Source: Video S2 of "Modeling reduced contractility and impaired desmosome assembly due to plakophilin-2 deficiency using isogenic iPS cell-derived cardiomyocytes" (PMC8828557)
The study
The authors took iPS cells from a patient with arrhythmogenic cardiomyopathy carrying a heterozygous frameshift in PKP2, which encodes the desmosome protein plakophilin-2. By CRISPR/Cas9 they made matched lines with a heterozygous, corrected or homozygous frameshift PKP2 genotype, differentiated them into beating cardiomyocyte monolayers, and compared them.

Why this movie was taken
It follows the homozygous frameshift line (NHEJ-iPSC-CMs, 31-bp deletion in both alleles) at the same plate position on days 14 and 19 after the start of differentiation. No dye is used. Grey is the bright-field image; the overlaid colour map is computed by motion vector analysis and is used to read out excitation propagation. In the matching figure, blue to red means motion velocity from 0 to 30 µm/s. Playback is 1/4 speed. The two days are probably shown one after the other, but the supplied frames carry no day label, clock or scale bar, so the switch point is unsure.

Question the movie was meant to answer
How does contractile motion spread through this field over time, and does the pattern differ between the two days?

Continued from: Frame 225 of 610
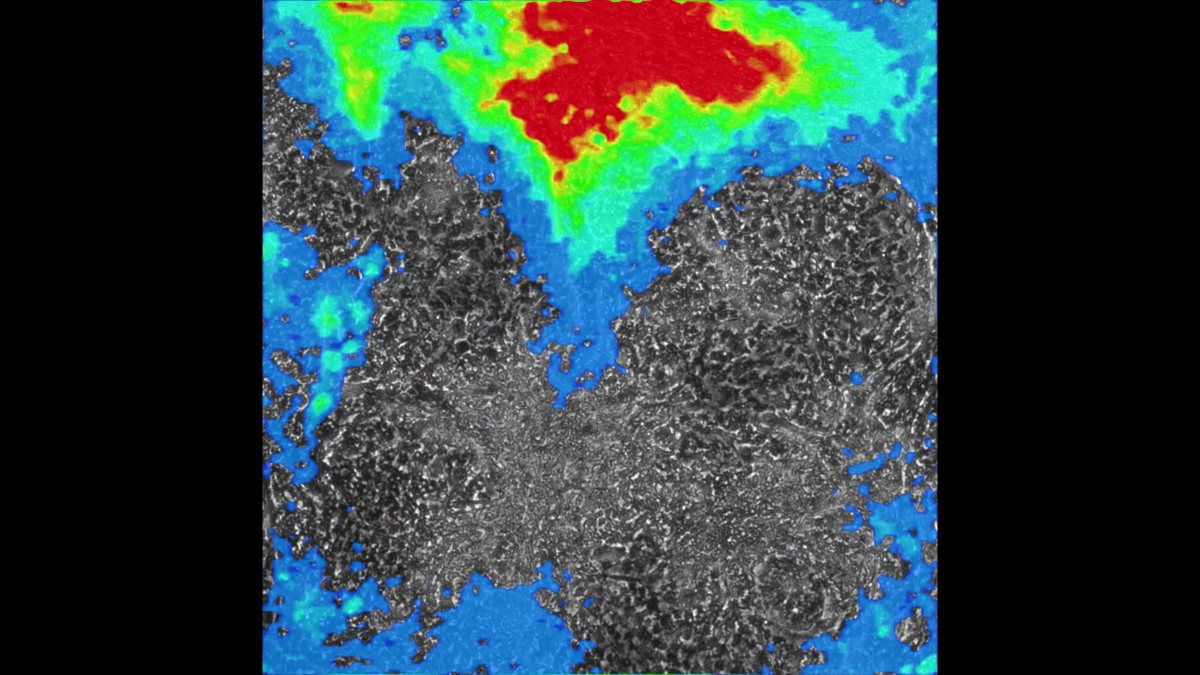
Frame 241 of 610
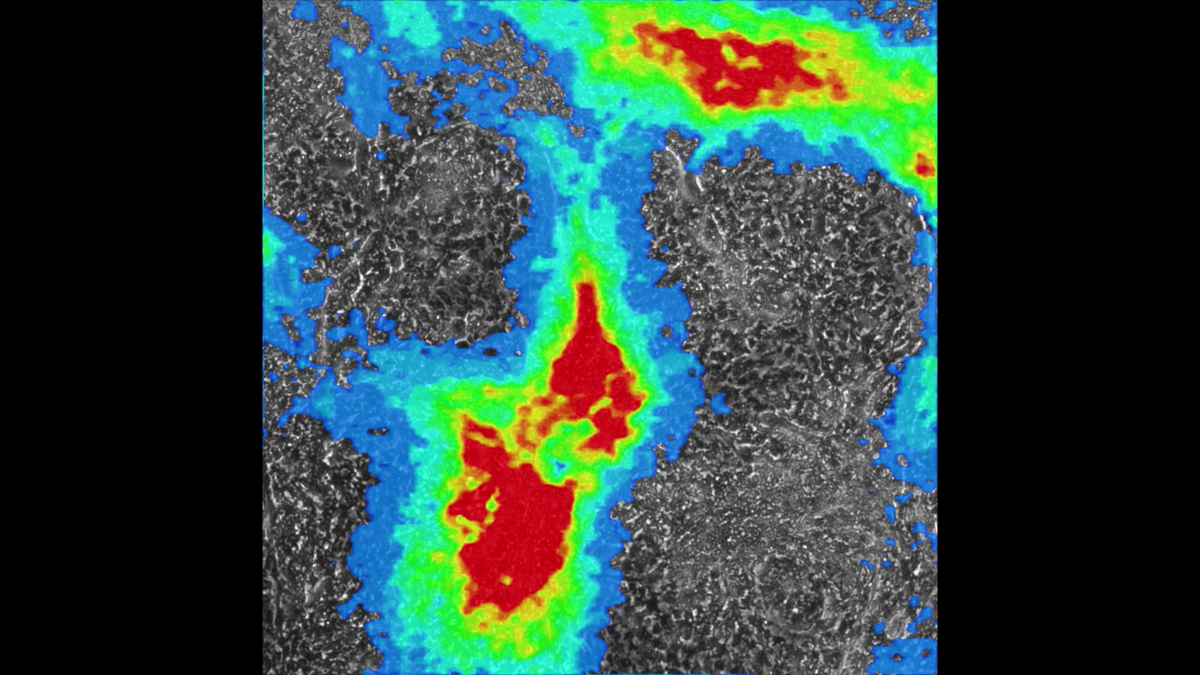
The myocyte network passes its fourth beat from strand to central patch, 60 frames after the same stage of the third. Because the front slows again where the strand opens out, the source-sink delay proposed earlier now looks like a repeatable feature of this path. The fast core runs down the strand, covers less ground per frame near its opening, then appears beyond it and spreads through most of the patch. Fixed tissue shape or a lasting patch of weak coupling could both cause this, so the delay alone does not implicate plakophilin-2.

The strand's lower end had slowed as its front moved on, but reaches top speed again while the patch contracts and draws it past its resting place. Strand cells stretched by that contraction fit better than a second activation, and the nearly still spot again shifts into the patch.

Along the band, a second fast zone trails the front and itself reaches top speed. The tissue there is swinging back from its upstream pull and on toward the downstream cells, so this is mainly release and a tug from neighbours rather than relaxation alone. The outer-flank cord's second, relaxing phase fades without recruiting its neighbours.

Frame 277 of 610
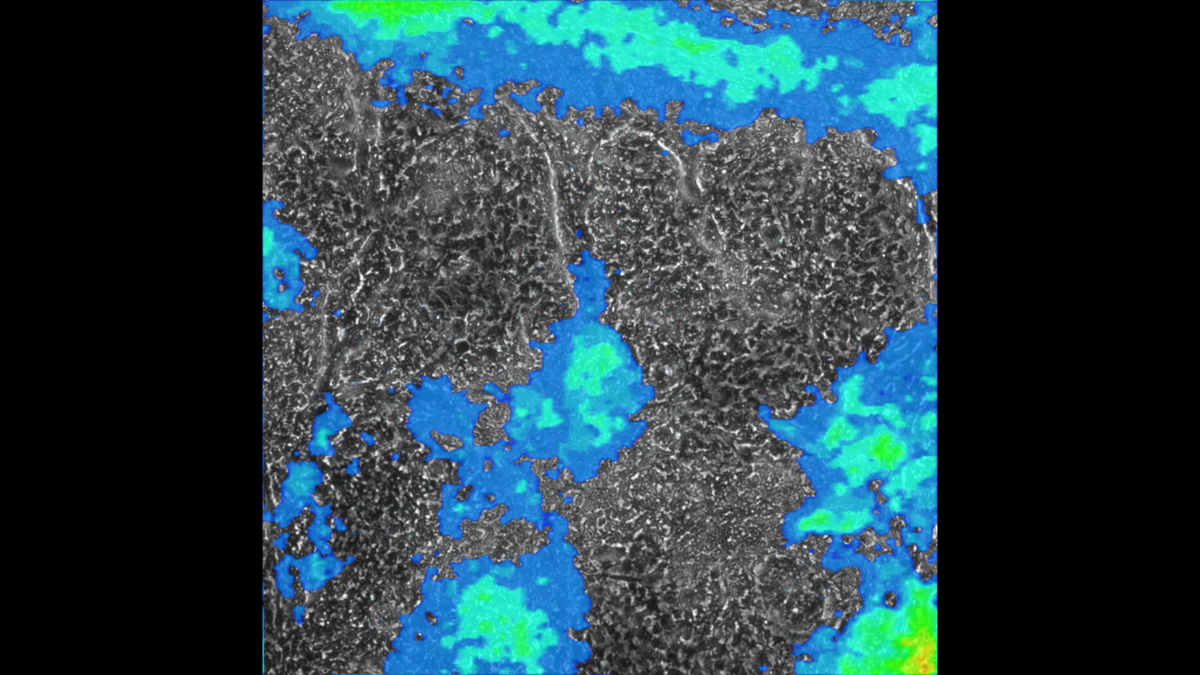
The myocyte network carries its fourth beat to the far side, relaxes, and probably starts a fifth. The central and lower patches move at top speed together, then slow as the lateral margin takes over, fastest at its lower corner. After a brief lull, both patches move again together while the upper strand stays slow.

This second phase closely repeats the layout of the fast phase, including the nearly still spot between the patches, but mostly at lower speed. It comes about 20 frames after the first in the patch and 24 in the margin, and returns the tissue to rest. That fits myocytes lengthening back along the paths they shortened on, as SERCA clears calcium. The lower patch alone returns to top speed, probably through recoil.

The outer-flank cord stays still on this beat, as it did two beats ago, so it follows only every second beat while the patch beside it follows each one. Its entry path therefore seems to fail on alternate beats already on day 14.

Slower motion travels down the band last of all and returns its tissue to rest, so this late phase is probably the band's true relaxation. The band's upstream end then starts moving again, about 60 frames after its last start. The main network's rhythm and route thus persist.

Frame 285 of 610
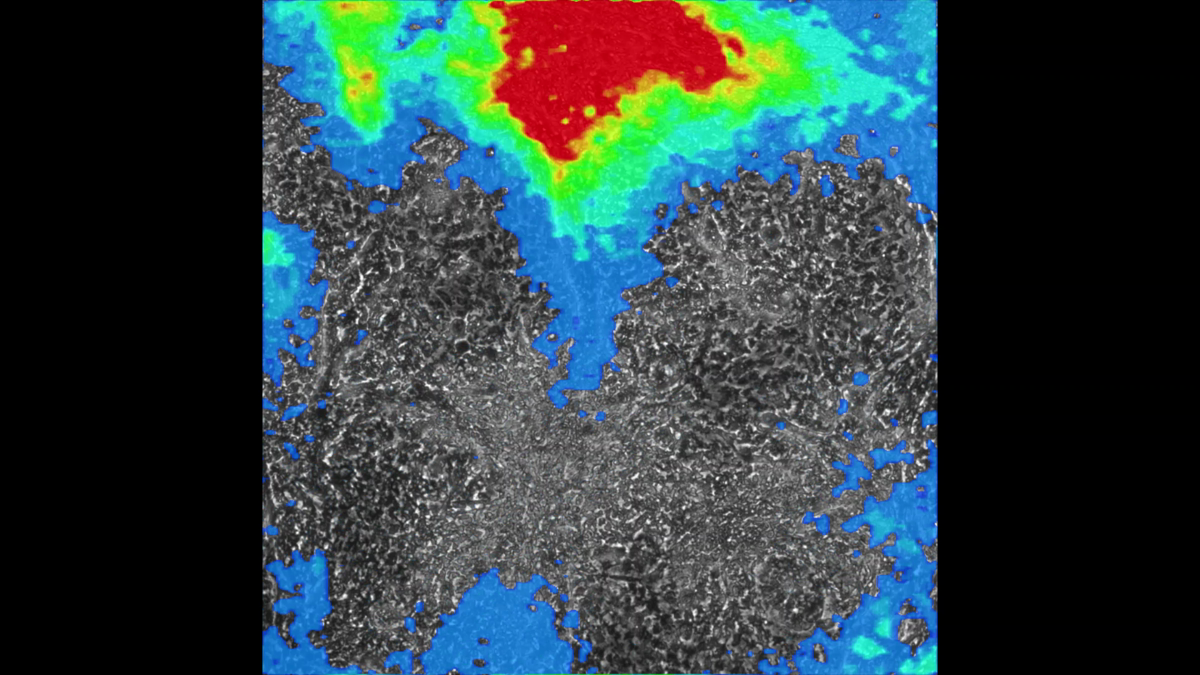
The fifth beat we have followed enters the mutant network on time, about 60 frames after the same stage of the fourth, with no sign of block or re-entry along its main route; only the outer-flank cord has been skipping beats. The edge band's myocytes reach top speed near its upstream end, and the front then spreads across the band and narrows into the strand's mouth. The fast zone touches the field's border as soon as it appears, so the pacing cells may lie outside the view.

Downstream, the central patch falls nearly still first, while the lower patch and lateral margin are still slowing. Relaxation thus seems to end roughly in firing order, as expected if each region runs its own calcium cycle.

The upper strand was almost still until the band contracted. Slow motion then appears along its whole length and into the patch's upper edge, which again fits pull ahead of the front. The spur speeds up, but the flank beyond still does not join the beat.

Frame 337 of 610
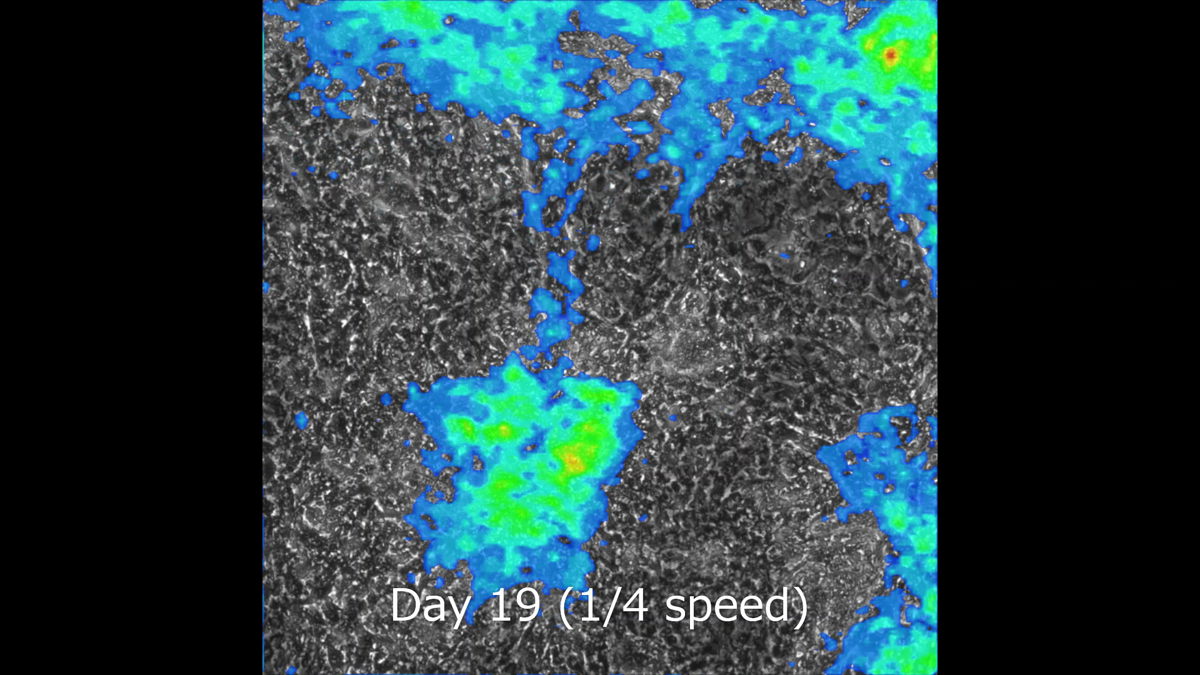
By day 19, the mutant myocytes still relay excitation along the old route but move more slowly and over a smaller area. The fifth day 14 beat had passed the strand's opening into the upper part of the central patch before the record switched. In the new beat, the edge band moves first, at about half its day 14 speed on average; then slow motion fills the strand and fans out at its opening, and the central patch follows at about a third of its former speed. The patch starts about 8 frames after the middle of the band, against about 16 on day 14, with a step of 4 frames. Conduction slowing is therefore not evident, despite the weaker motion. The pause at the strand's opening is not resolved either.

Weaker contraction, stiffer matrix or poorer adhesion after plakophilin-2 loss could each explain the reduced motion; ageing alone might too.

The lateral margin starts with the patch, instead of well after it as on day 14, so its timing has changed as well.

Before this beat, nearly the whole sheet fell still. The patch did not move while the band and then the lateral margin finished the previous beat, so its relaxation was too slow or brief to register, or it missed that beat.

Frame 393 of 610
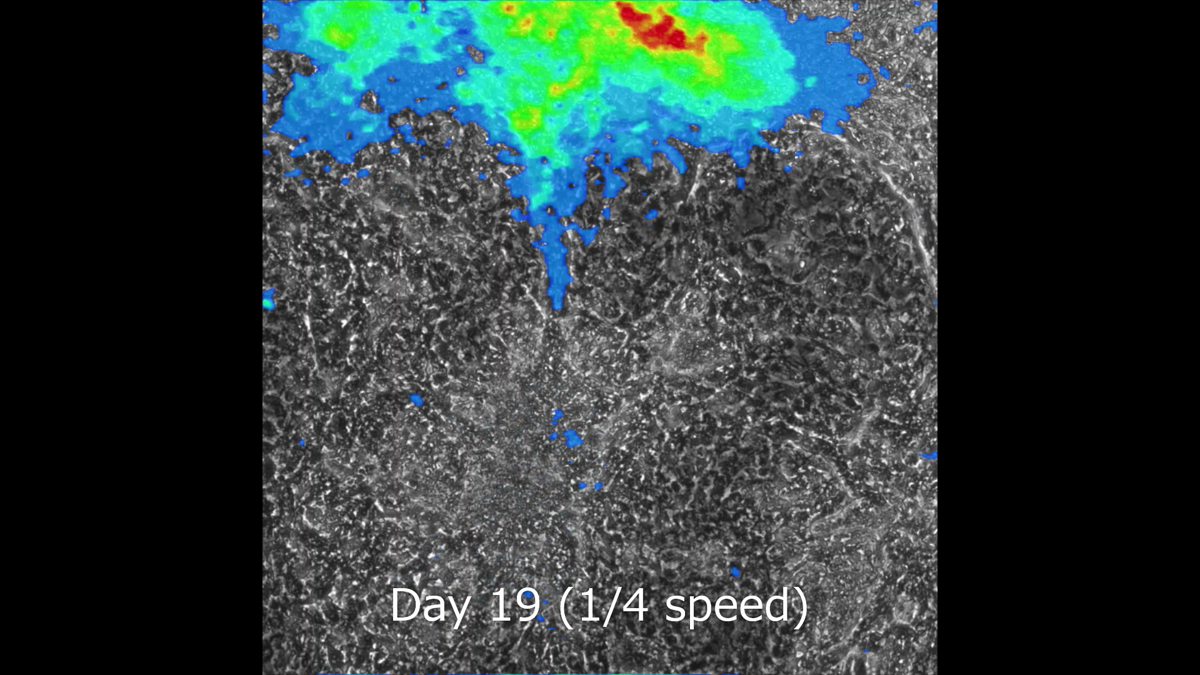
The mutant myocyte network completes its day 19 beat, relaxes, and starts another along the old route. Contraction passes from the central patch into the lower patch. After a near-lull the patches move again more slowly, first mainly around their rim and then through the centre, which fits sarcomeres lengthening against opposing pulls.

The patch's twitch has become much longer. Its relaxation peaks about 42 frames after its contraction, against about 20 on day 14, and the tissue stays displaced in between. The lateral margin keeps nearly its old gap, about 24 frames, so the change is local. The patch is therefore still moving after the band and margin have fallen still. Slower calcium clearance or a longer action potential could explain this, and neither need come from plakophilin-2 loss. The patch falls still only just before the next front arrives.

The outer-flank cord starts just after the patch, then moves again about 24 frames later, before the patch itself relaxes. That earlier return fits a separate twitch of the cord's own myocytes.

The new front touches top speed in the band. The patch has not fired again 56 frames on, and judging by the front's position the interval is probably longer than day 14's 60 frames.

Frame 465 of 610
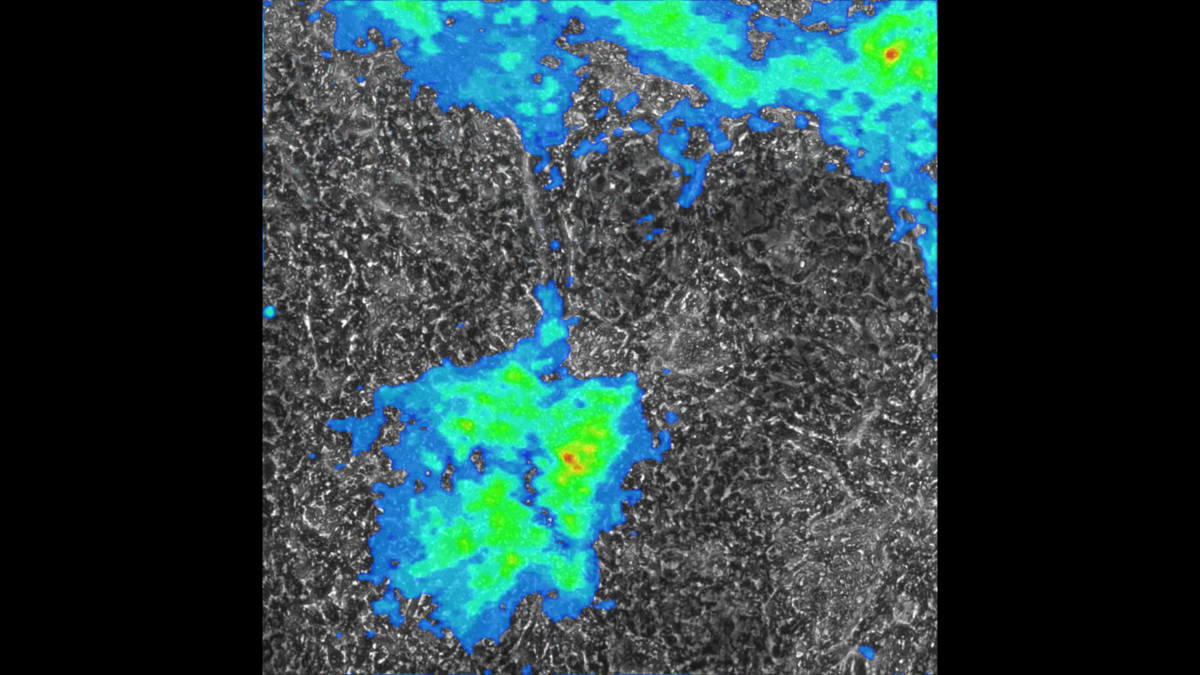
The central patch has skipped a beat: excitation reached the edge band and lateral margin, but apparently failed to get through the strand or into the patch. After the band's front passed, the margin moved and relaxed while slow motion reached the lower strand and died out, and the patch stayed still. The lower strand shifted toward the band and back, as expected if it was pulled by the band or shortened with no opposing patch. The margin's beat without the patch shows it has a second route, round the corner or beyond the field.

The band fired again after slightly over 60 frames, and this time the patch contracted at moderate to high speed. Its silence before the previous patch beat therefore now looks like another miss, suggesting 2:1 block. The longer interval I noted belongs to the patch, at nearly 130 frames, not to the source.

Two weak points are plausible. The narrow strand may supply too little current to the wide patch; in patterned human iPS cell-derived cardiomyocytes, fast pacing through such a geometry gave 2:1 block just beyond the transition (PMC6610482). Or the patch, having only just relaxed from its long twitch, may still be refractory. In other work, plakophilin-2 loss reduces sodium current and conduction velocity (PMC10932571), but ageing or remodelling could act too. Excitation without visible contraction is also possible.

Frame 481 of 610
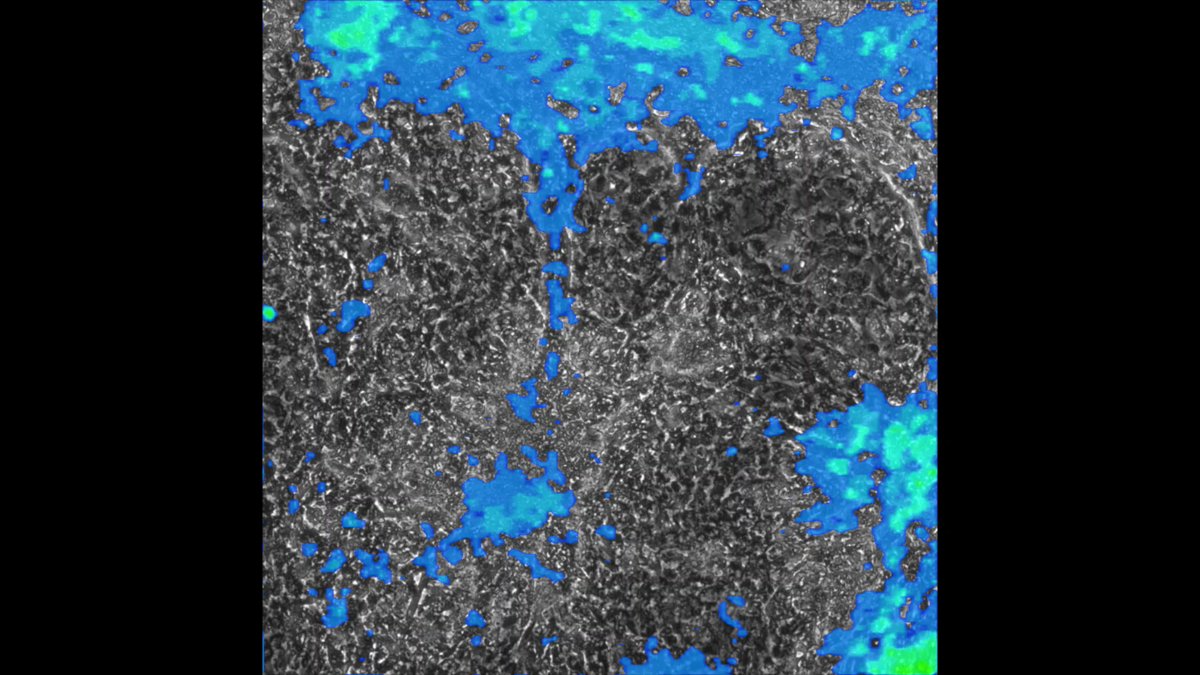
The mutant network completes the beat that got through the strand, and its two arms end separately. The central and lower patches pass peak shortening speed: fast motion lingers longest toward the lower patch, then fades to a slow remnant, as expected near full contraction before relaxation.

Meanwhile the lateral margin starts up while the patch slows, first along the border of the field and with still tissue between it and both the corner and the patch. It now follows the middle of the band by about 20 frames, against about 12 on the two previous beats. A fixed relay round the corner would not shift like this, so the margin is probably supplied at least partly from outside the view. It also fired during the skipped beat, whether or not the strand conducts.

The outer-flank cord starts moving just after the patch, faster than the tissue beside it, then fades. This matches its timing on the previous conducted beat, as expected if the patch excites it; pull from the patch remains possible.

The edge band, nearly settled, then moves slowly along its whole length, with slow, broken motion down the strand. Near-simultaneous onset, too early for another beat, suggests relaxation and passive drag.

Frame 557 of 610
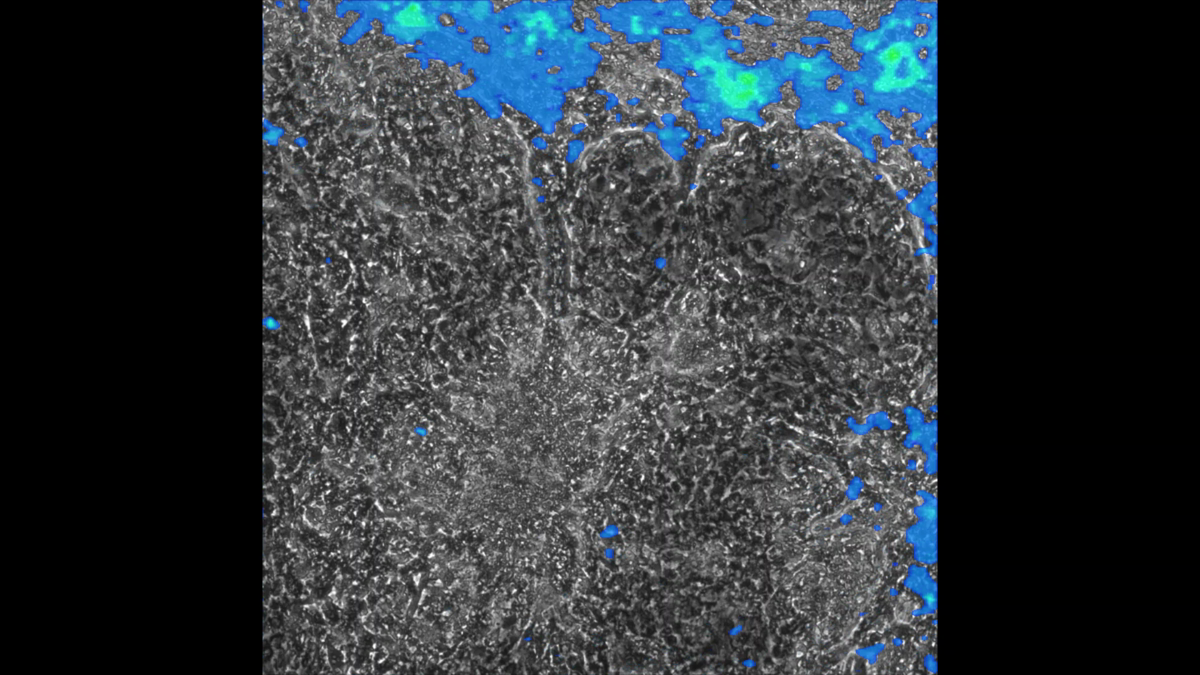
The central patch misses another beat, so day 19 now shows miss, beat, miss, beat, miss, which makes stable 2:1 block in or beyond the strand much more likely than sporadic failure. The patch first relaxes from its conducted beat, moving around its rim, then throughout at moderate speed, again about 40 frames after contracting. It has almost settled as the band's next front reaches the strand's mouth at high speed. No patch contraction follows, while the margin moves much as it did about 64 frames earlier. The source thus keeps its pace, and the margin does not need the patch.

Slow motion reaches the lower strand and shifts it toward the band, then returns with the band's second phase although the patch is silent, so it is probably passive pull from the band or a front that dies there.

The outer-flank cord relaxes about 12 frames before the patch does, so it is not simply carried by it. It then stays still on the missed beat, which fits myocytes excited through the patch.

The strand may supply too little current, or the patch's long twitch may leave it unready when the next front comes. Reduced junctional or sodium current after plakophilin-2 loss could contribute, but motion alone cannot show this.

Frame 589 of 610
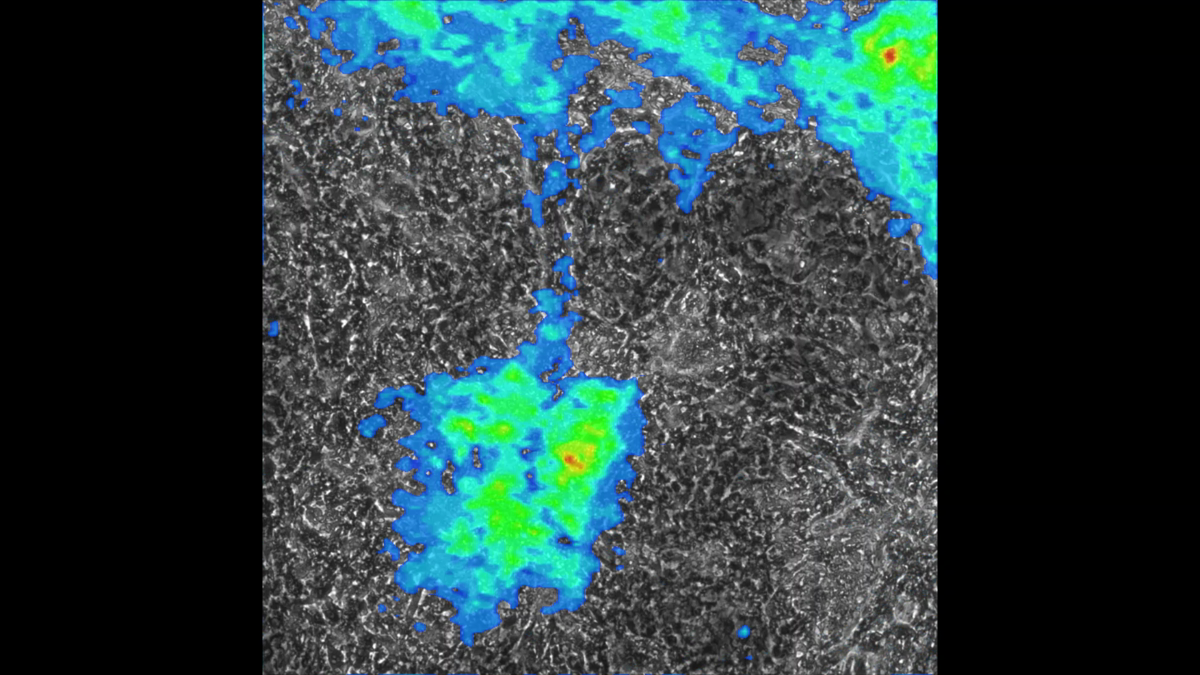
The central patch fires again after its missed beat, completing three miss-beat pairs in a row, so 2:1 transmission through the strand is now the best reading of day 19. The edge band starts on schedule. As its front sweeps downstream, slow motion reaches the whole strand, then first the patch tissue at the strand's opening, and soon most of the patch at moderate to high speed. This order fits entry through the strand and argues against an independent slow pacemaker in the patch.

The patch again starts about 8 frames after the middle of the band, sooner than day 14's 16, so conduction fails outright on alternate beats without visible slowing on those that pass. By now the patch has rested through a whole skipped beat, with time for sodium channels to recover and for calcium to clear, so the few strand cells may more easily charge it. Alternating contraction despite excitation on every beat remains possible.

The band's fast zone now runs continuously around the corner into the upper lateral margin, but the tissue below it is still quiet, so this does not show that the corner supplies the lower margin. The large flanks are quiet. None of this isolates plakophilin-2 loss as the cause without the corrected line.

